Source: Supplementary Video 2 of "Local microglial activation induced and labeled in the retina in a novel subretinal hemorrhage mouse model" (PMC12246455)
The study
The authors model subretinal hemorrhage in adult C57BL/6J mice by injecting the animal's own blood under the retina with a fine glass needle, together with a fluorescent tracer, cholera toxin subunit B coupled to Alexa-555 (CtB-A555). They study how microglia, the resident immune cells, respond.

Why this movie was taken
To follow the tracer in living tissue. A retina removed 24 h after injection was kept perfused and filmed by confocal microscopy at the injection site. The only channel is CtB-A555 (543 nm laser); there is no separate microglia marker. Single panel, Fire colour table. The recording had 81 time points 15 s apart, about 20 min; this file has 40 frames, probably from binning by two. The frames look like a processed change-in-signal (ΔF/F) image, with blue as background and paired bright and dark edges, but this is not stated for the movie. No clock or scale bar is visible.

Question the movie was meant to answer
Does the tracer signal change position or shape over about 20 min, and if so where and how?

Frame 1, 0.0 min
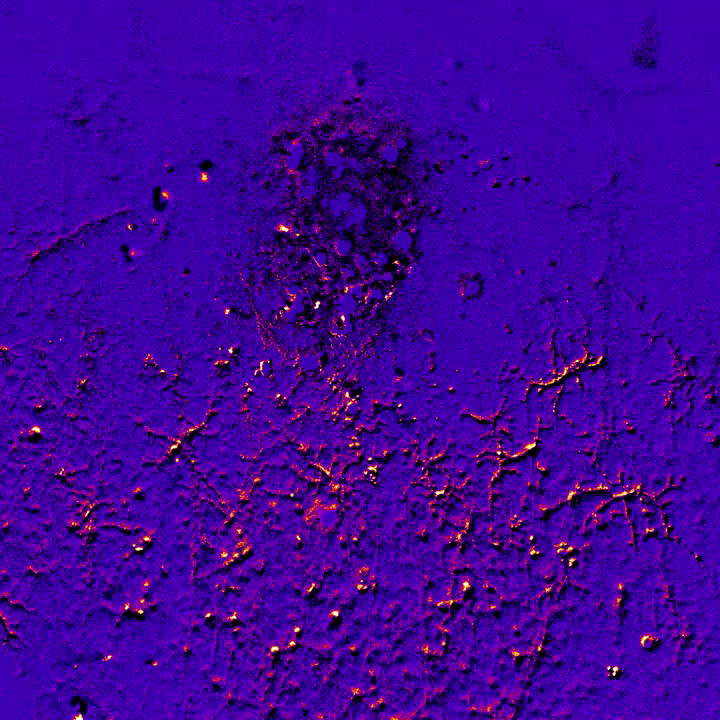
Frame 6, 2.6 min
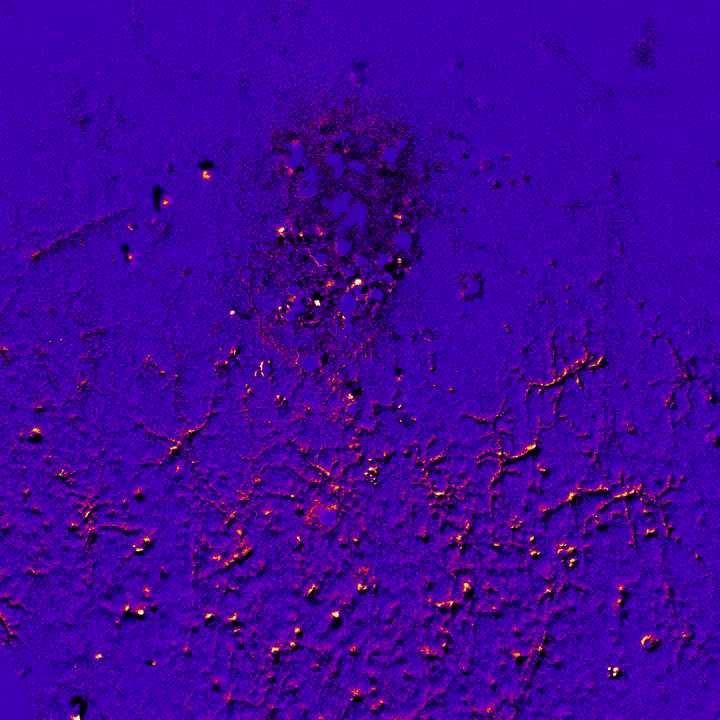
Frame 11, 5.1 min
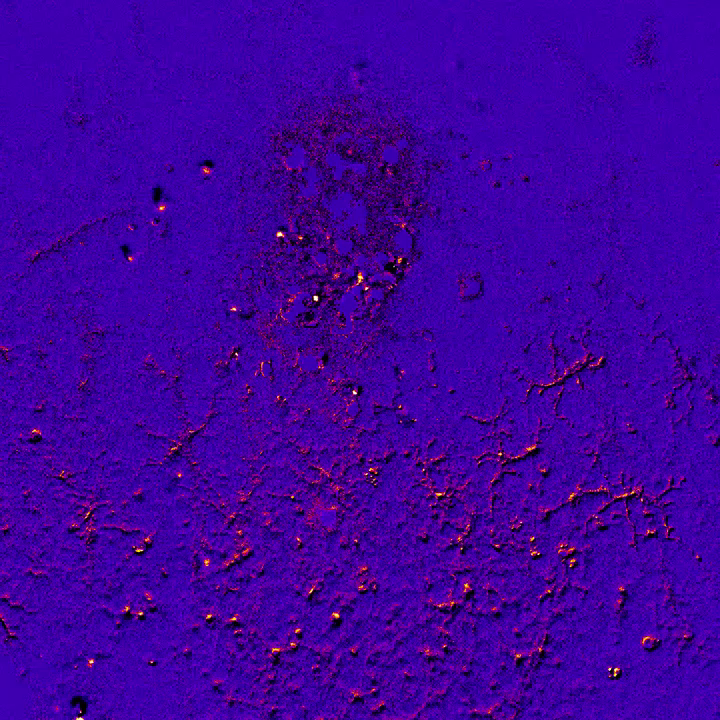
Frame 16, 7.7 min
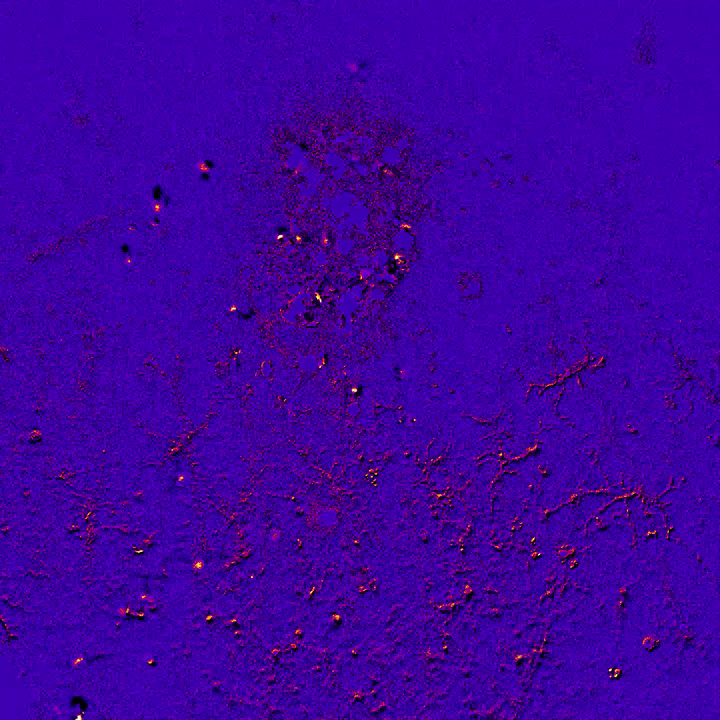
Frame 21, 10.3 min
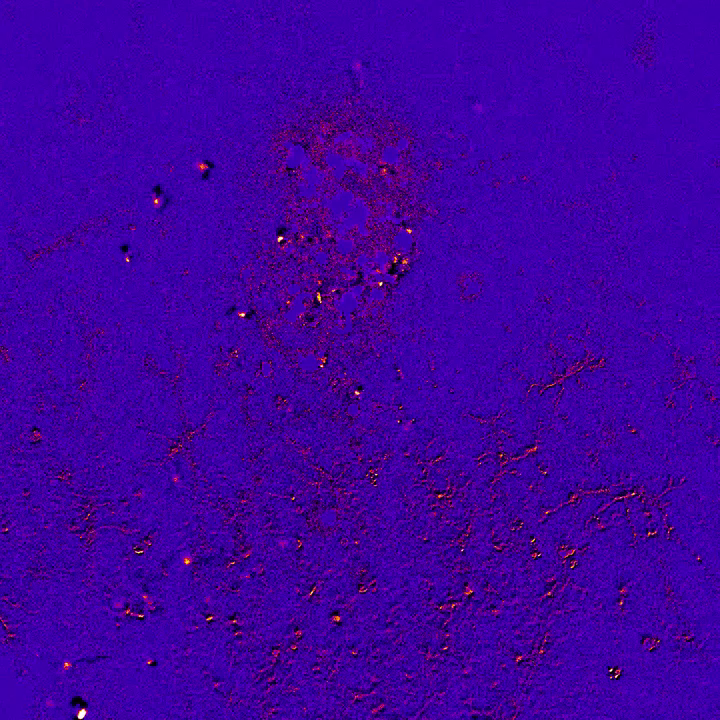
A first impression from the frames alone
A tracer-bearing body travels about an arbor's width between stationary arbors, then bends sharply. Seen: one compact body moves away from the core through most of the movie, bends near 15 min, elongates, then becomes compact again, while neighbouring arbors shift only slightly and together. Known: retinal microglia usually move their processes far more than their cell bodies over minutes, while endosomes and small leukocytes can travel this way. Inference: a bend with a shape change beside fixed neighbours fits a small motile phagocyte, or cargo following a curved unlabelled process, better than uniform drift or steady flow. Either would mean tracer is carried away from the injection site one day after the bleed. Debris in a local eddy is not excluded.

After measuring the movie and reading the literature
One tracer-bright body wanders through injured retina
One day after blood and a dye were injected under a mouse retina, one small dye-bright body crept along a winding path for the whole 20-minute recording while its neighbours barely moved; a crawling immune cell may carry it, but this was not shown, and the authors' own figure already draws the track.

What the movie cannot decide comes first. It has one tracer channel, one retina and no perfusion-off or fixed control, so neither the carrier nor the cause of motion can be tested.

What is seen is solid. One day after blood and cholera-toxin tracer were placed under the retina, most tracer-marked structures stay in place. Of 76 bright spots below the core that one tracker held for at least 30 frames, 1 moved more than 33 px: body A, 90 px against a median of 8. It starts beside a branched structure and travels left for all 20 minutes, net 91 px after drift correction. A second body, B, travels 59 px in 28 frames before fading. A's bend near 15 min is real, about 80 degrees and then back, but it is one of several undulations. The shape change is weaker: it recurs elsewhere, and one of two measures misses it. Only about 50 of A's 91 px increase its distance from the core, so 'away' is partly sideways.

Scale is uncertain, because the figure's bar makes arbors nearly twice as wide as the paper's morphology table. The range is 55-110 um net and 3.5-7 um/min (inference), above the microglial soma speeds I read elsewhere.

I favour tracer cargo inside a crawling phagocyte, at about 50%. The motion is persistent and stop-and-go, and A and B hardly covary. Fixed tissue shows Iba1+ cells packed with tracer at the pigment epithelium. A faint glow lies ahead of A's bright core in 5 of 5 time blocks. But this sign is clear in 1 of 4 tracked bodies, borderline in B and absent in C and D; it was an afterthought, and A's near-constant heading means an image gradient could contribute. No cell outline was found, and the paper reports no internalized tracer in ramified inner-retinal microglia. Cargo in a hidden process (27%) and passive movement in a local current (20%) remain open; some weak positive correlations between other bodies fit the latter.

The track is not new. The authors' time-coloured Fig 10B draws the same S-shaped trail, and their legend says that microglia move dye particles away. Fig 10C does not cover it. Cargo carried from a lesion by microglia has been filmed in zebrafish. What is added here is measurement, and the caution that the carrier is unidentified. A cell reporter, a nuclear dye and a perfusion-off control would settle it.

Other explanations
1. Cargo carried in, or at the tip of, an unlabelled process: about 27%. For: bright core only a few px across, curved path, start beside a branched structure. Against: 55-110 um net with no reversal is long for one process (inference).
2. Debris or a loose cell moved by perfusion or a local eddy: about 20%. For: perfused explant, no perfusion-off or fixed control, some weak positive correlations between bodies (A-C vy r = 0.35, B-C vx r = 0.37). Against: small steps with pauses, different headings, weak A-B covariation. Not excluded.
3. Cell inside a capillary: about 2%; vessels unlabelled, untested.
4. Drift, linking or processing artefact: about 1%. Against: 1 of 76 same-tracker spots moves this far; shuffled linking reaches at most 34 px, against 65 px for A's automatic fragment; Fig 10B shows the same curve.

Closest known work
Nearest: PMC12246455 (source, opened): same movie, plots this track and states outward transport by microglia. Left over: only the measurements, the largely sideways path, and the point that the carrier is not identified.
PMC4553390 (passages opened): zebrafish microglia carry AnnexinV cargo from an ablation site; soma speeds 1.5-2.7 um/min. Same: cargo leaves a lesion in a phagocyte. Differs: larval fish, labelled cells.
PMC12782555 (passages opened): reactive microglial somata in prion-mouse slices, 13-19 um/h. Same: reactive cells moving in explants. Differs: slower, no cargo.
PMC7556865 (passages opened): label-free immune cells in LPS-inflamed mouse retina, displacement 16.1 um at 6 h and 4.6 um at 24 h. Differs: in vivo, no cargo.
PMC3026789 (passages opened): retinal explant microglia move processes, somata stay put; uninjured.
PMC13365027 (passages opened): mobile microglia in aged slices; no tracer.

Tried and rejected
Leading glow as a general sign of crawling cells: not upheld; clear in A, borderline in B, absent in C and D. Rotating the heading gave only a smooth cosine-like curve and is not an independent null.
Dark-hole test for an unlabelled cell body: negative, without a positive control, so inconclusive.
Elongation specific to the bend: rejected.
Counting short travellers by automatic linking: 13 tracks above 20 px net, but shuffled frames gave 1-17, so that count is not evidence.
Shared flow: only weak correlations, but flow is not excluded.

